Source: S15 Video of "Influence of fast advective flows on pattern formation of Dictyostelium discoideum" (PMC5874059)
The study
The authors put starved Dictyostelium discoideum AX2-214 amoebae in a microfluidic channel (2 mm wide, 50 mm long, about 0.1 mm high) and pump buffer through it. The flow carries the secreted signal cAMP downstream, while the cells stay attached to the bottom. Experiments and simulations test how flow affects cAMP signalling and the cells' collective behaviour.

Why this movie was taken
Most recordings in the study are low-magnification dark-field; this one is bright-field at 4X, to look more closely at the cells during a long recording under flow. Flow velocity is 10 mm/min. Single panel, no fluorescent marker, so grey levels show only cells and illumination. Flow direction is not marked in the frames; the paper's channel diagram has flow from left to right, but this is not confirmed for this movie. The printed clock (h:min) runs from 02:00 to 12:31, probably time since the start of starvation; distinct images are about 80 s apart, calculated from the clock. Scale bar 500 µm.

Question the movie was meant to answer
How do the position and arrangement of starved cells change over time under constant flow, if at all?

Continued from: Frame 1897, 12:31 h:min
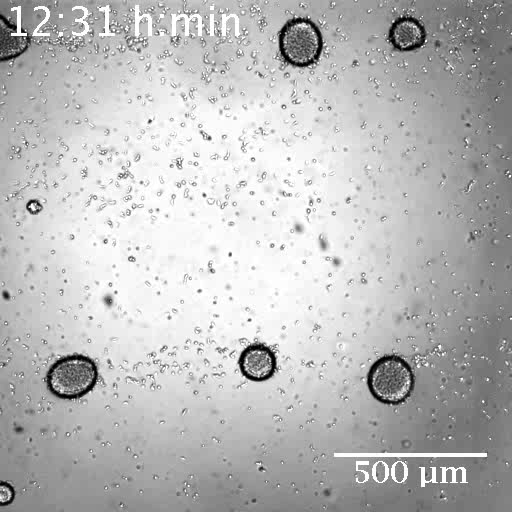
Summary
Starved *Dictyostelium* amoebae survive famine by gathering. In other work, cells relay cAMP, crawl toward its source and bind through adhesion proteins such as csA. Here, loose clumps at 02:00 mostly spread into a carpet of single cells by 02:41. Neighbouring cells then gathered into many small clusters, mainly between 05:00 and 05:31, probably through cell–cell adhesion and short-range attraction. Between about 06:02 and 06:19 most small clusters opened into elongated cells and streams, zone by zone across the presumed flow axis, consistent with cells becoming competent for cAMP relay.

Aggregation was not a one-way process. From about 06:25 to 08:45, aggregates repeatedly compacted, frayed into radial cells, dispersed and regrouped. Individuals differed, some in opposite sense, but loosening came in loosely shared rounds near 07:13, 07:43, 08:07 and 08:41. After about 08:50 consolidation prevailed: streams fed larger bodies, and by 11:06 these were compact mounds, mostly about 120–170 µm across. The last streams were drawn in or shed by about 11:32, and the large mounds barely moved thereafter. Neither cAMP nor adhesion proteins were imaged, so their roles are inferred.

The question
Partly answered. The movie clearly shows that position and arrangement change under constant flow: a dense scatter at 02:00, small clusters at 05:31, streams and radial aggregates at 07:11, partial dispersal at 08:26, and a few separate mounds with leftover single cells at 12:31. Around 02:04 a few dense clumps apparently jumped at least some 200 µm, and others later crept, both the way the channel diagram says the flow runs; most late tails also trail that way. Later streams nevertheless pointed in several directions, and the final mounds stayed nearly still. Adhesion and active crawling therefore matter more than simple washing downstream. How much flow shaped the result remains open: cAMP is invisible here, and the study's movie without flow shows curved and spiral signalling waves but ends at 06:30, before mounds form.

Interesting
1. Large aggregates opened and re-formed in loosely shared rounds 24–34 minutes apart before stabilising (07:02–08:45). In other work cAMP waves recur every 8 down to 2–3 minutes (PMC6478855), so one round is not one wave; slow changes in signalling, or signals failing before adhesion locks cells together, could set it. The reversals are clear, the partial coordination is statistical, and the cause is uncertain. Imaging a cAMP sensor with labelled cells, in wild type and csA mutants, would test this.

2. The final mounds lie in two rows about 1.1 mm apart, along the presumed flow axis. With so few mounds chance was possible, but a longer dark-field recording at the same flow speed also ends with mounds in long rows parallel to the channel, so rows look typical of this flow. Flow-carried cAMP could link centres within a row. Flow reversal and aggregation without flow would test it.

3. Many single cells stayed motile yet ungathered, especially centrally (09:46–12:31). In other work up to 15% of starved cells do not aggregate (PMC4184345); these may be such cells, lack a usable gradient, or be affected by the strong central light. Their persistence is clear, the reason is not. Delivering cAMP gradients, imaging receptor reporters and varying illumination would separate these explanations.

